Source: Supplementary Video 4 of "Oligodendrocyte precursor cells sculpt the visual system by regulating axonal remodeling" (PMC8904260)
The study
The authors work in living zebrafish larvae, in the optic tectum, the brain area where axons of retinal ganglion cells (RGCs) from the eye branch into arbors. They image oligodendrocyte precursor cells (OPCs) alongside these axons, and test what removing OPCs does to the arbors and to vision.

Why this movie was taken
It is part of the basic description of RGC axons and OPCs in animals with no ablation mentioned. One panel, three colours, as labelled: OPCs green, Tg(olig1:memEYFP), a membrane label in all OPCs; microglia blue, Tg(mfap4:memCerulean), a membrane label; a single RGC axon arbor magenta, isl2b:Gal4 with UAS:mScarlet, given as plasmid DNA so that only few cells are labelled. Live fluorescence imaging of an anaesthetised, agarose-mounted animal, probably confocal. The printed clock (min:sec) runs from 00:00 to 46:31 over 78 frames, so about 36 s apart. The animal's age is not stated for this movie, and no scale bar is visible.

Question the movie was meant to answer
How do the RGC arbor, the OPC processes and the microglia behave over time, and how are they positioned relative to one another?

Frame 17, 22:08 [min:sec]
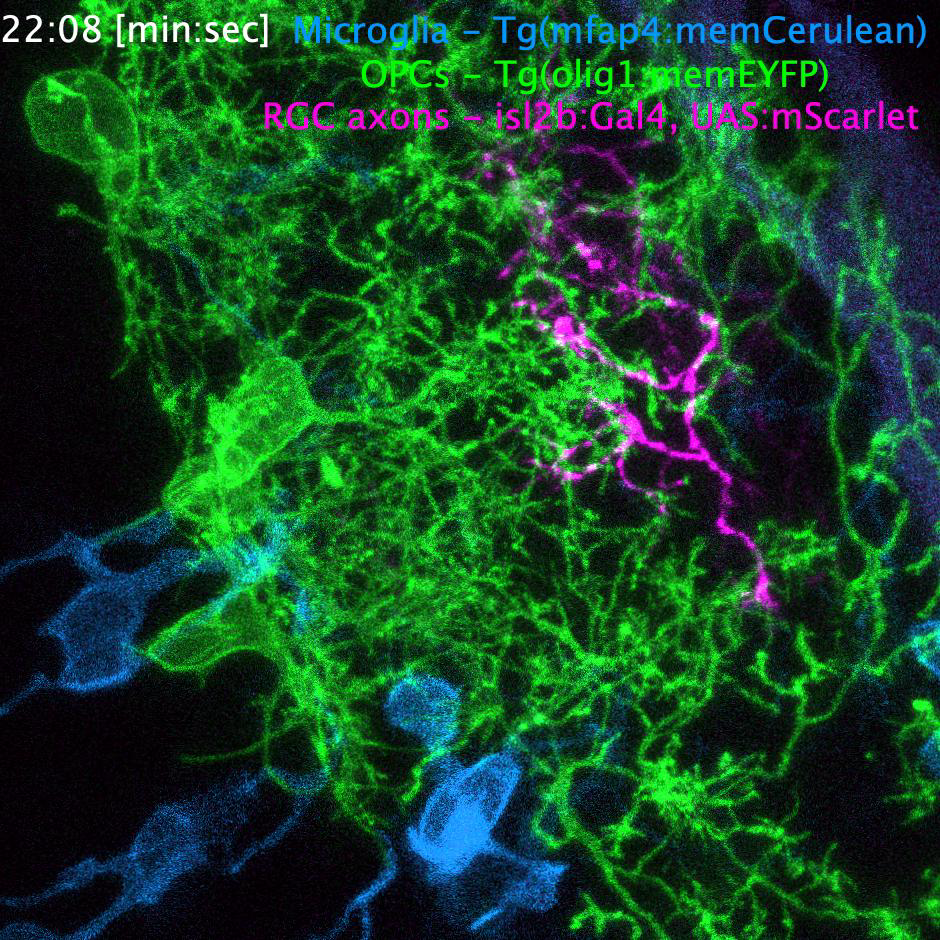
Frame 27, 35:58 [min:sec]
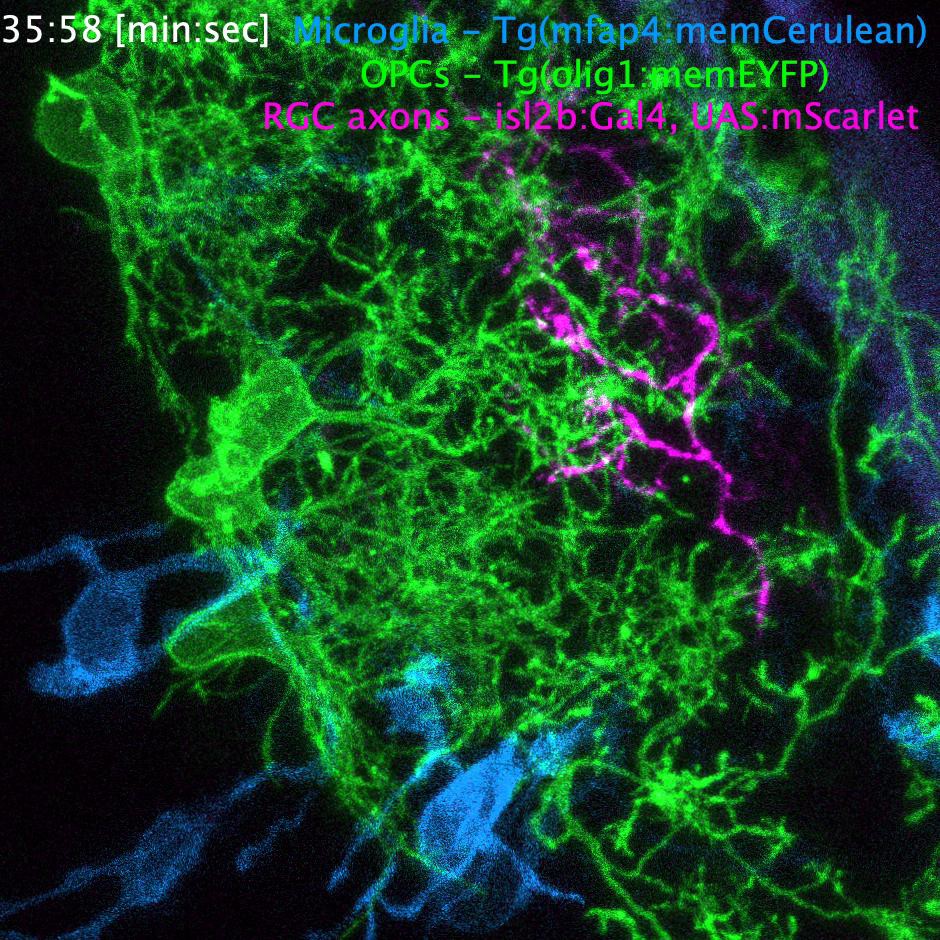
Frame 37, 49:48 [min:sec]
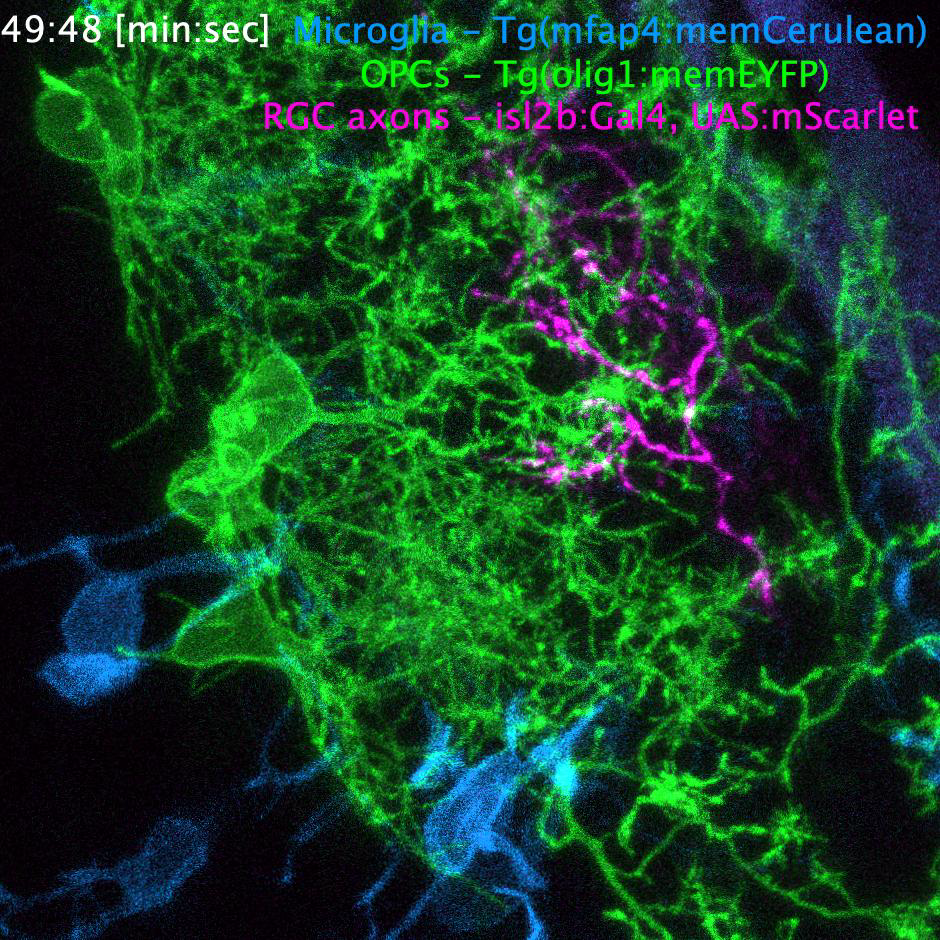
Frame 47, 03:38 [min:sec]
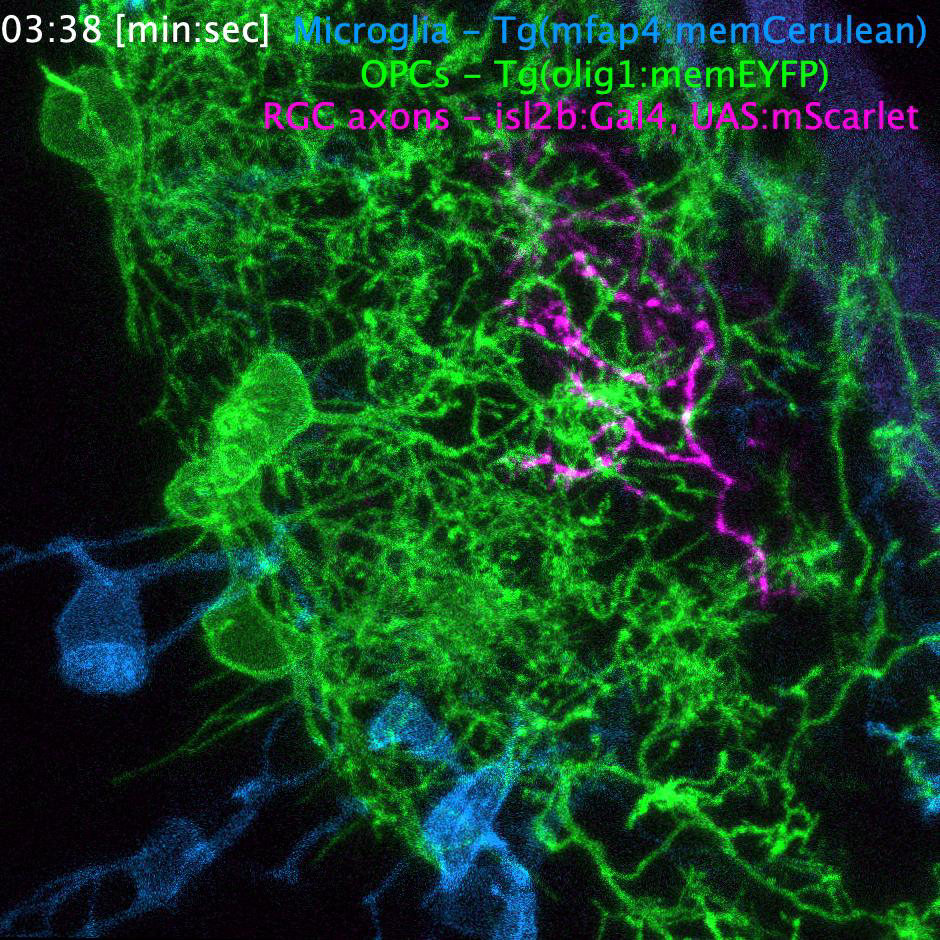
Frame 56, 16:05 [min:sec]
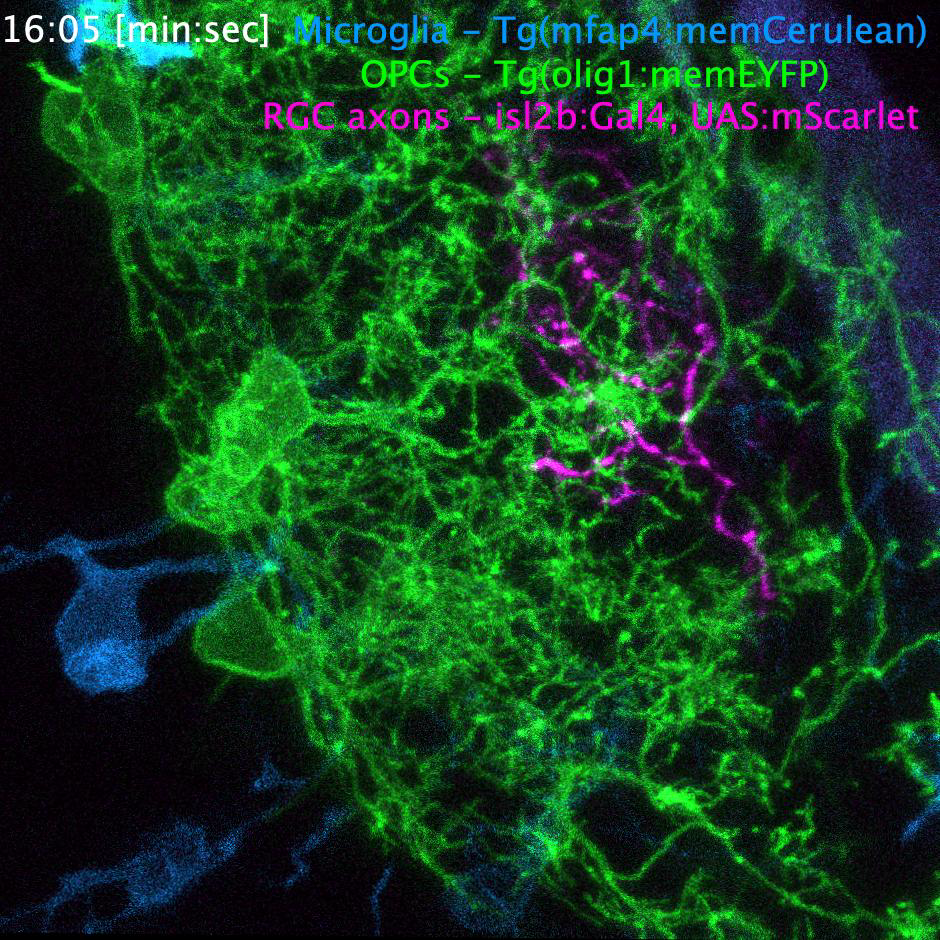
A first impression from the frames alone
Upper side of a ring of axon twigs is lost as an OPC tuft condenses inside it. Seen: around frames 20-31 the lower twigs form a near-closed ring with OPC processes inside and across it. From about frame 31 to 40 OPC label becomes dense there, and the upper side of the ring stops being traceable while the lower side remains, with strong axon/OPC overlap. Later the site is a simple lower branch below a dense OPC tuft. The notes describe the tuft, and twig growth beside it, but not this local loss. Inference: OPC processes may displace, prune or take up small axon segments, or may fill space left by twigs retracting on their own. No bright microglial process is nearby. Whole-arbor dimming comes later (frames 48-49), so it does not easily explain a loss at frames 34-40. Bright OPC label could still mask a dim twig in the merge.

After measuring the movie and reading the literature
One axon twig shrinks beside gathering glial processes
In one living fish larva, one fine twig of an eye-to-brain nerve fibre slowly shortened to a stub while processes of precursor glia gathered around it, a kind of event the authors already count, and this movie cannot show whether the glia caused it.

A retinal axon in the fish tectum constantly adds and withdraws fine twigs among processes of oligodendrocyte precursor cells (OPCs). The first reader saw the upper side of a ring of twigs vanish around frames 31-40 as OPC processes condensed inside it. This rests on one arbor in one movie, and the tests that would settle cause, contact and enclosure in depth, cannot be run on a projection.

In the axon channel alone the ring is several twigs. The lower one stays. Of the two that could be its upper side, one is lost. That middle twig is still traceable at frames 34-40; its far end fails around frames 28-34, it holds a shortened form to about frame 50, and it is a stub at 54-57. The top twig, under the densest OPC label, is almost fully traceable over frames 29-52, dips, recovers at 61-68 and weakens late as the arbor dims. So the early loss in the merge was partly a colour effect. OPC label in the loop does rise, roughly doubling by frames 45-48 while the field is flat. Leakage is too small to hide the twig, and microglial signal is absent.

Does the OPC gathering remove the twig? Evidence is mixed. Against a simple link, the top twig survived under rising OPC label, and thin segments that were lost had no excess OPC gain in any of four time windows. For a link, the OPC rise precedes or accompanies the loss, and in one of four windows lost thin segments lay where OPC label was already denser (P=0.032, uncorrected). In the final window loss was highest where OPC label rose most. A second loop lost nearby is no clean control, because an OPC process meets its edge. I saw no lasting detached speck in the loop, but uptake cannot be excluded without depth.

The paper already reports that OPC interactions frequently precede tip retraction, cites this movie, and counts 83 of 263 retractions after contact against 180 without. It shows that OPC ablation reduces branch elimination and leaves open whether OPCs guide or prune axons. Rapid branch turnover is known in this system, and OPC uptake is reported in mouse. The other movies opened cannot test repetition.

I conclude that one real twig retraction, mistimed in the merge, coincided with a real OPC gathering. It is a known kind of event. Turnover not specifically driven by the gathering is the more likely reading, contact-promoted retraction remains possible, and displacement or uptake is not shown.

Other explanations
1. OPC contact promotes this retraction, as the paper proposes (about 28%). For: timing, projected overlap, denser OPC label at lost thin segments in 1 of 4 windows, and 83 of 263 retractions following contact in the paper. Against: T survives under more label; no excess OPC gain at lost segments in any of 4 windows. The paper's test (extending tip, contact, retraction within seven frames) could not be run.

2. OPCs take up or sever the twig (about 3%). For: axon fragments in mouse OPCs. Against: no lasting detached speck seen in the loop, M shortens toward its root. Brief beads at frames 31-44 cannot be placed in depth, so this is not excluded.

3. Masking, drift, focus or fading (about 4%). Against: red readable under green, drift corrected, L and trunk persist, much of the loss precedes the frame 48-49 dimming. M leaving the projected slices is not excluded.

4. Microglial pruning (<1%): no microglial signal in the ring.

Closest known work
Nearest: PMC8904260 (source; passages and six figures opened): same preparation, RGC retractions with and without OPC contact, and less branch elimination after OPC ablation. Left over: only the description of this one loop beside a transient OPC gathering.

PMC4801415 (passages opened): branch birth and death of zebrafish RGC axons; I saw no OPC analysis in the passages read.

PMC9889886 (passages opened): EM of axon fragments in mouse OPCs; uptake is not shown here.

PMC9534756 (passages opened): mouse OPCs engulf thalamocortical inputs, with 30-min live imaging; different species and internalisation resolved.

PMC7963485 (search abstract only): microglia prune RGC axons in Xenopus; no microglial signal at this site.

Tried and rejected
Masking by OPC label: rejected. Second loop as a contact-free control: withdrawn, an OPC process meets its lower edge. First arbor-wide test mixed thick and thin branches; repeated with thick branches excluded and a shift null, which left one uncorrected positive for initial OPC density and none for OPC gain. Fixed-path kymographs under-describe moving twigs, so M and T were tracked. The M tracker failed at frames 8 and 16-18 and was unstable after 54; isolated values were not used. A detached speck below the loop at frames 35-36 is gone by 37 and is not evidence of uptake.

